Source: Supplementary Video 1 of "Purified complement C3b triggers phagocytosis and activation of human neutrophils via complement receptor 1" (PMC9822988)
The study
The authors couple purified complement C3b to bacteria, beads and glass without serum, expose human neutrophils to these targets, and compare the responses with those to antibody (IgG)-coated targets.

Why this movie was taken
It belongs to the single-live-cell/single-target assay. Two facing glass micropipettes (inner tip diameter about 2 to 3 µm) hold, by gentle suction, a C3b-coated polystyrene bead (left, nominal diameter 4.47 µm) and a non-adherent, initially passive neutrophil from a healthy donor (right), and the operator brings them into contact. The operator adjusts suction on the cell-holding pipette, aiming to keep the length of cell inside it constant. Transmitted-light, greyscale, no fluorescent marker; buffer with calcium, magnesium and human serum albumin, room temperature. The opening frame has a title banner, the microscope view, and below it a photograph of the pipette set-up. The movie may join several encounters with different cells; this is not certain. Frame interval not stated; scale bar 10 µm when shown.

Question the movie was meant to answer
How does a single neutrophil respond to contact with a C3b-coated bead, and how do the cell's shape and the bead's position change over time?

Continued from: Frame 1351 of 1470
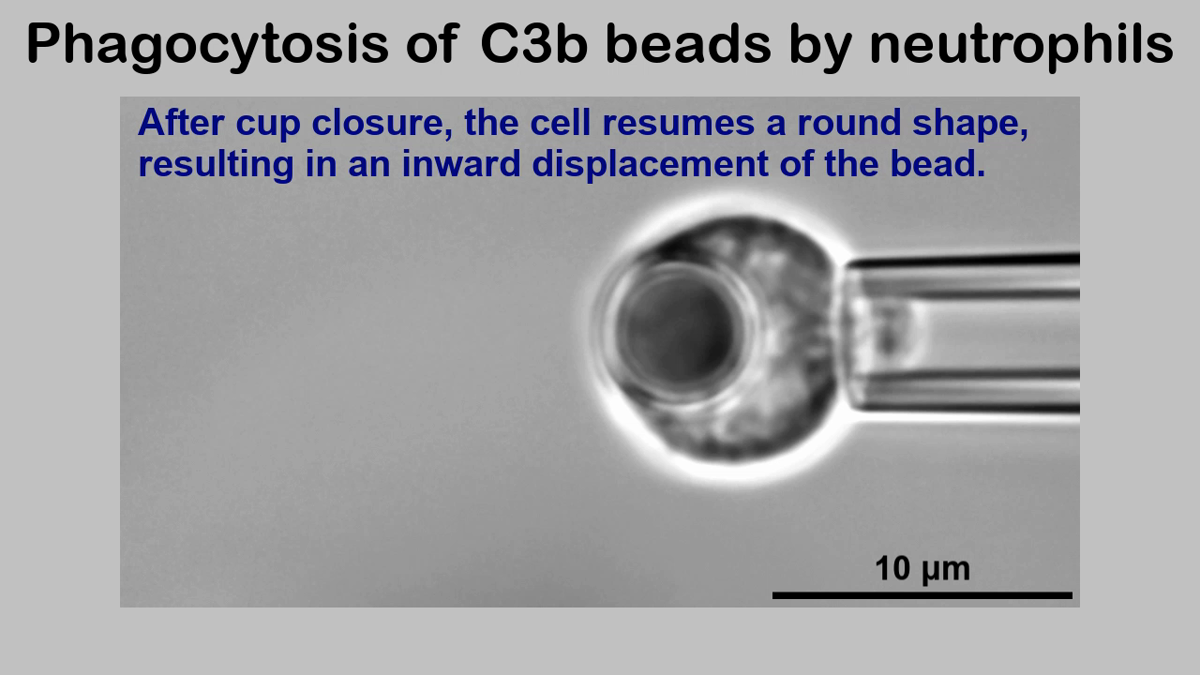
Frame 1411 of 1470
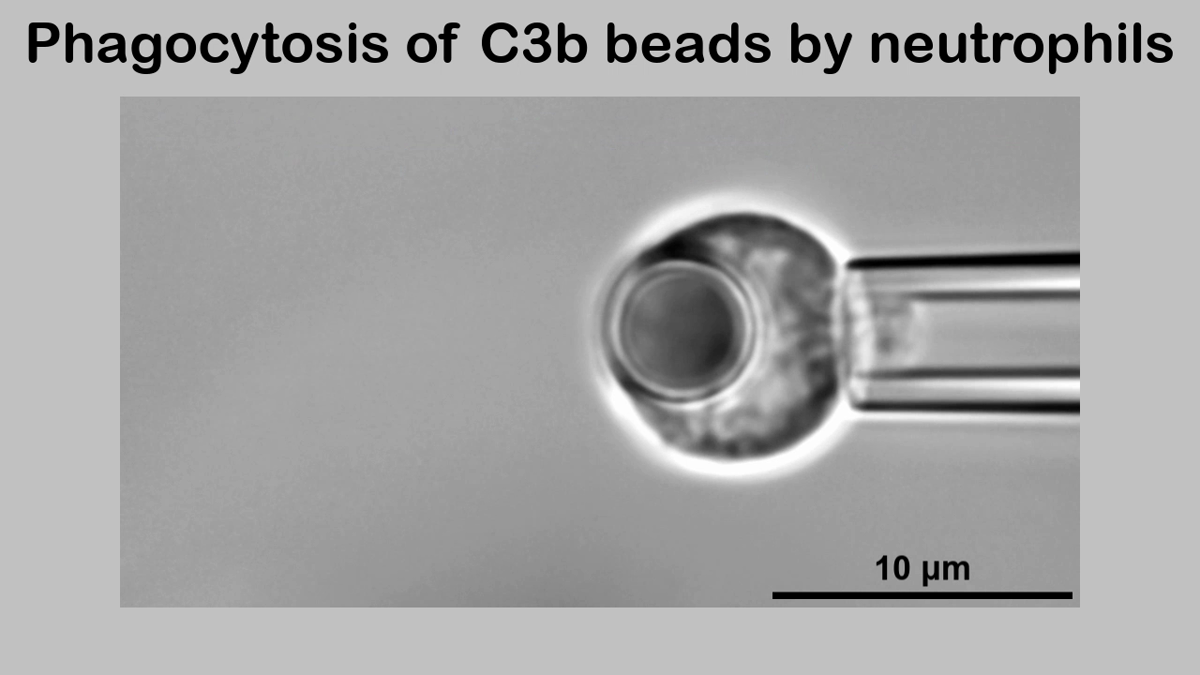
The neutrophil is at its end state: rounded, about 8 µm across, with the C3b bead beneath its front surface. After a small refocus early in the interval, the granule pattern, bead, outline and aspirated length of about 2.7 µm stay exactly the same while the caption fades. This is almost certainly a held image, so it cannot show how long the cell stays round or whether the bead would later move deeper.

The refocus makes the granule-free wedge beside the bead darker and sharper again, another sign that its darkness follows focal plane as much as cup actin, but its presence in both planes confirms that granules have not filled that corner. The body shows no new protrusion or polarity, so the cup response looks transient and confined to the bead, with cortical tension probably restoring the sphere afterwards. Sealing of the phagosome and granule fusion with it remain untested here.

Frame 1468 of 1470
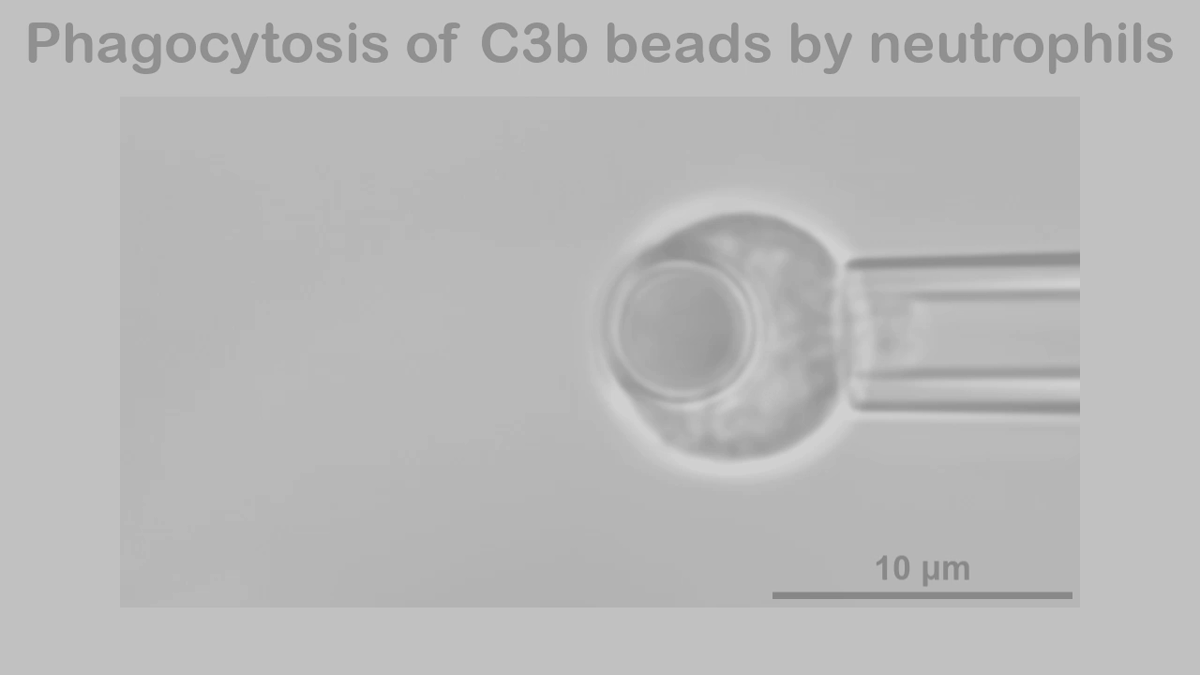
The neutrophil does not change further: its outline, granule pattern, granule-free wedge, aspirated length and enclosed C3b bead all match the previous frame as the held image fades out. The fading contrast is not a cell response, and nothing here tests how lasting this state is.

Across the encounter, this cell tethered the bead for more than 400 s, then built a lopsided cup, enveloped the bead, drew it inward and rounded up again. Because the bead carried purified C3b without serum, this supports the idea that C3b can do more than tether a target, probably through CR1 and local actin assembly. The movie shows only one replayed uptake, with no receptor block, uncoated bead or actin marker. It therefore cannot identify the receptor, show how often cells respond, or explain the long lag, and phagosome sealing and maturation remain unseen.

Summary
A rounded human neutrophil was offered one C3b-coated bead. In other work, engaged phagocytic receptors trigger actin polymerisation that pushes membrane around a target, while cortical tension rounds the cell and carries the bound target inward [PMC3029235]. Here the cell stayed passive through 32 s, was touched by the bead by 44 s and held it unaided by 56 s, probably through C3b-CR1 bonds. It was still round with the bead outside at about 462 s; most of the time from 62 to 330 s was not shown.

By 474 s thin lips flanked the bead, and by 530 to 550 s membrane surrounded it. The bead lay about 3 µm further in by 590 s. The cell then rounded up, its pointed cap receding between 716 and 764 s, and the recording ended at 768 s. A slowed replay of the same encounter, whose images match the timed ones, showed the order: thin lips from about 465 s, a small inward pull from about 475 s, a cup around half the bead near 500 s, a sideways swing during envelopment, and deeper movement as the cell rounded. Actin, receptors and tension are inferred, not imaged.

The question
The neutrophil tethered the C3b bead for over 400 s without visible uptake, then formed a cup, enveloped the bead, drew it inward and became nearly spherical again. The movie answers this clearly for one cell's shape and bead position: separated (frame 1), tethered and round (454, 769), cup (1009), and bead within the cell outline after rounding (640, 1468). The aspirated part varied between about 2 and 3 µm but shortened during the fastest inward travel, which argues against suction as the cause.

It answers only partly for neutrophils in general. There is one encounter, replayed, with held images, a time gap and no uncoated or IgG bead. The paper's second video shows three C3b and three IgG encounters with similar bead trajectories once aligned in time, so the course after onset is not peculiar to this cell. Neither video identifies the receptor or resolves phagosome sealing.

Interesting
1. Long tethering preceded a comparatively fast response: lips to apparent enclosure took roughly 80 s, near the 66 ± 19 s reported for antibody-coated particles [PMC3029235]. Receptor signalling might need to reach a threshold, or the cell might have been primed late. I am confident of the delay, unsure of its cause. Test: calcium imaging across many cells while varying C3b density, with uncoated and IgG beads as controls.

2. Thin lips appeared before clear inward travel, with no outward push; most travel accompanied or followed envelopment, at about 25 nm/s. Lip growth may need actin assembly while inward travel needs mainly cortical tension and adhesion; in antibody-bead uptake, no significant myosin-driven pull was found [PMC3029235]. I am moderately confident of the order, since focus hid lip edges. Test: image actin and membrane in three dimensions while measuring cortical tension, inhibiting Arp2/3 or myosin II separately.

3. A granule-free wedge emerged beside the bulkier lip and did not shrink during rounding. It could be residual cup actin excluding granules, though its darkness varied with focus. I am fairly confident it exists, but not of its composition. Test: label F-actin and granules together, and follow the cell longer to see whether granules refill it.

